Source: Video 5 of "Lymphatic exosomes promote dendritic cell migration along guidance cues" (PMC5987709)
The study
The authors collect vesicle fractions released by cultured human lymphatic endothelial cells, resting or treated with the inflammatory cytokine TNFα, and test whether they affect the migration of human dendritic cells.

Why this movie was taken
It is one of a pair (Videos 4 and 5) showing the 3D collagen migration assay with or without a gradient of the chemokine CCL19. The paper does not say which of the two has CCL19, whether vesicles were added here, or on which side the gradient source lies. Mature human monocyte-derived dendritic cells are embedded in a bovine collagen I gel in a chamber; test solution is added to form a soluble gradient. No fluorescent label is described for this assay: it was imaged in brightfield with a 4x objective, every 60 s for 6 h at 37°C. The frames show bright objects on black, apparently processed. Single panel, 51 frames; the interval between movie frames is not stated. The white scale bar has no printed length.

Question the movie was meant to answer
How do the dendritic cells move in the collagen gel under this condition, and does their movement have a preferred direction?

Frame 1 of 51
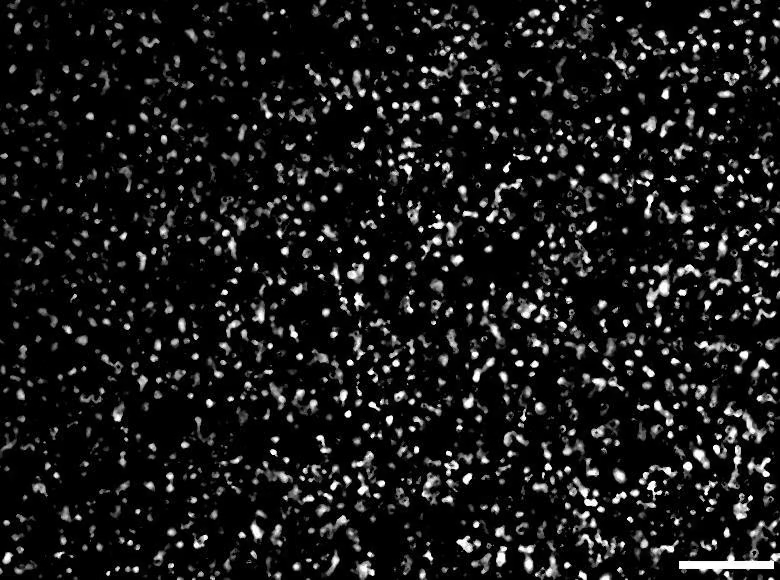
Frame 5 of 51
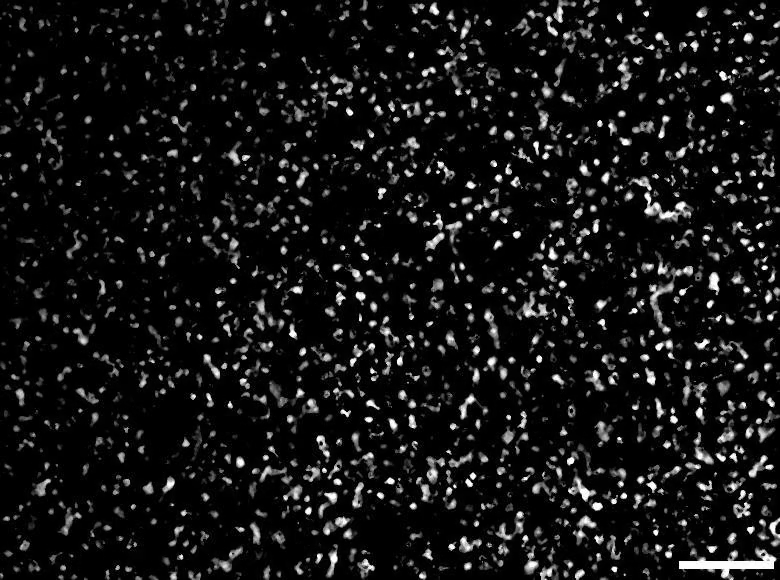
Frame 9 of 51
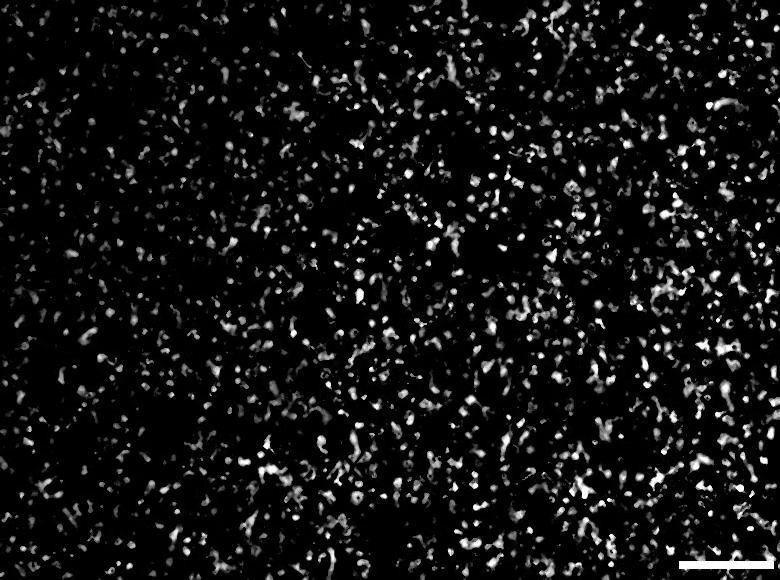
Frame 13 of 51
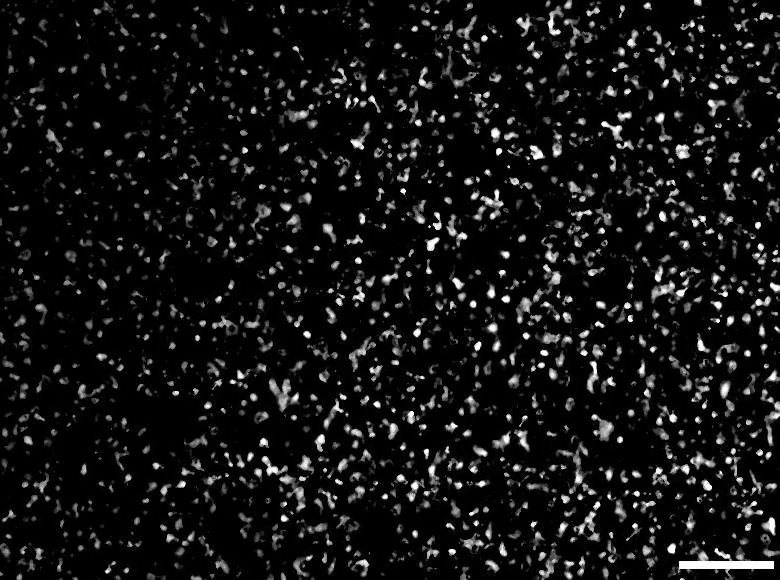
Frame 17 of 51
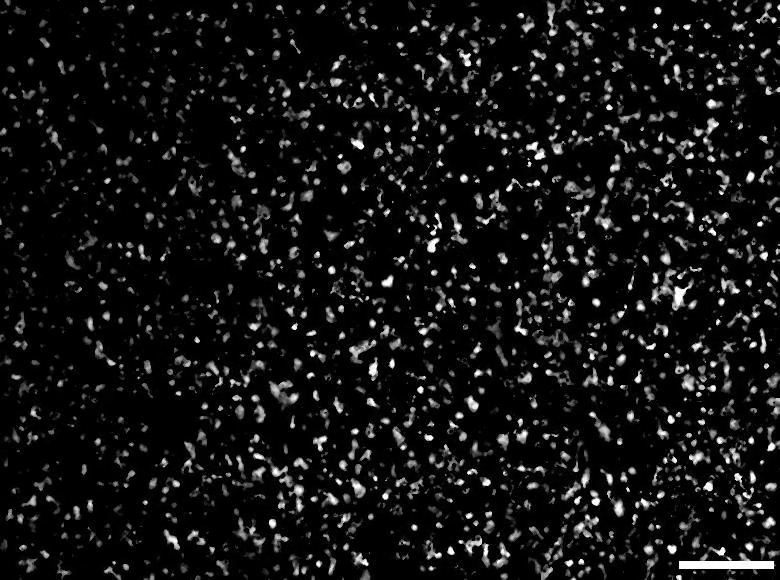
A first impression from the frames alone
One gel site is a lasting dendritic-cell hub: groups noted separately form and disperse at almost the same place all movie. Seen: the early bright group, bent strand, branched group, saturated many-armed body, loose body with thin strand, star, slanted body, Y-shaped group and final remnant all lie at nearly the same site, which is weakest around 34-36 and never clearly empty. The notes mostly treat them as successive brief gatherings. Inference: occupancy outlasts the local cell arrangement, so something fixed may retain or attract cells, such as a collagen pocket, a dying cell releasing attractants, an adhesive particle or a few slow cells. A population with no field-wide heading could still contain local attraction. Chance crowding in a dense region, or an out-of-focus object below passing cells, is the main alternative.

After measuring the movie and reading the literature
Crowded spot in gel is probably chance
One spot in the collagen gel stays unusually crowded with dendritic cells for most of the movie, but a few slow cells and random wandering give similarly crowded spots in about half or more of simulated movies, so it is not evidence of a hub.

Mature human dendritic cells wander through a collagen gel. The supplement settles the condition: Video 5 has no chemotactic gradient, frames are 3 min apart, and grey values were inverted with background subtracted. The first reader saw several odd-shaped groups at one site and suggested a lasting hub. Collagen imaging, z-stacks and replicate gels are not available, so a weak passive trap cannot be ruled out.

The crowded site is real. It lies near x=675, y=289, in a field that does not drift. Averaged over time it is the second-brightest patch at 12 px smoothing, 3.7 SD above the field mean, above average in 98% of frames, with about twice the usual cells within 12 px. It is neither unique nor permanent: about thirty other maxima are as continuously occupied, and it falls from three times the mean at frame 18 to average at frame 51.

Of 38 tracks touching the site, three stay 30-35 frames and together span the movie, while the median stay is 4 frames. The bent, many-armed and Y-shaped bodies appear where these neighbours touch or overlap; which of the two is untested.

Does the place itself act? An attractive site should draw cells in. At 12-25 px the mean step is zero and at 25-45 px slightly outward; only the innermost annulus is weakly inward, at the 90th percentile. The test recovers Video 4's CCL19 drift, and simulated attraction shifts it. Speed and mean stay are ordinary, though simulations show that trapping could raise occupancy without inflow.

The decisive comparison is the one the first reader proposed. Independent walkers with no special place gave a brightness peak at least this high in 11 of 14 runs at 12 px and 8 of 14 at 9 px, and in 6 of 10, 5 of 10 and 5 of 10 further runs with the same or lower persistence. Two results lean the other way. The site's cell count, 2.30 times the mean, slightly exceeds the highest in 12 of 12 simulated runs (1.92-2.27), although in SD units all 12 exceed it. And spectrum-matched Gaussian maps give p=0.03 at 6 px, against 0.18 and 0.39 at broader scales.

So the brightness form of the reader's own refutation is met and the count form is borderline. Slow mixing with a few nearly stationary cells, looked at after the fact, is sufficient; I give it 78%. The paper, in the passages and figures read, plots only whole-field displacement and directionality. The nearest opened result is clustering of the same cell type in dishes; nothing here is established as new.

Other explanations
Passive retention by a collagen pocket or sticky particle: about 12%. For: 3 of 38 tracks are long residents; count excess at the edge of the null. Against: mean stay and speed ordinary; the longest stay is typical (35 frames against a grid mean of 33 +/- 10). Weak trapping is not excluded: in simulation it raised occupancy without changing inflow.

Local attraction (dying cell, chemokine): about 4%. For: high count; weak inward step in the innermost annulus. Against: none at 12-45 px, where moderate attraction would show; weak or very short-range attraction is not excluded.

Homotypic adhesion as main cause: about 5%. Shapes fit; one projection cannot separate contact from overlap.

Single static or out-of-focus object: about 1%. Pixel pattern at the site correlates only 0.17 at lag 20 (grid 0.12 +/- 0.08) and 0.13 at lag 35, and features move. A stationary cell at about (682,292) in frames 1-33 contributes.

Drift or splicing: excluded. Inversion, background subtraction and saturation may merge neighbours.

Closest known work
Nearest opened: PMC6783514, human monocyte-derived dendritic cells form homotypic clusters in culture, more on non-adherent surfaces, reduced by blocking CD18. Same cell type; differs as clusters in dishes, not a place in collagen.
PMC5987709 (source, opened): same movie; whole-field directionality only.
PMC10110959 (opened): mouse bone-marrow dendritic cells switch between slow-diffusive, slow-persistent and fast-persistent modes; compatible with slow residents; 2D, no density analysis.
PMC4583262 (opened; none of 'cluster', 'aggregat', 'displacement' matched): dendritic cells in collagen.
PMC9234131 (not opened; abstract): chemokine gradients in 3D dendritic-cell chambers.
Left as new: nothing established; only an unreplicated dense patch.

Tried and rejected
Drift and repeated frames: none. Static object by pixel-pattern autocorrelation: rejected. First walker simulations had too much density variance (0.54-0.56 vs 0.37 at sigma 12) and were discarded for a matched set and less persistent sets. Inward-flow test: null at 12-45 px, with Video 4 drift and simulated attractors as positive controls. Count simulation: borderline, the site's ratio to the mean slightly exceeds 12 of 12 runs while its z-score is below 12 of 12. The site was chosen after the fact as a field maximum. Simulated flow controls used true positions, so tracker losses in crowds are not fully covered.

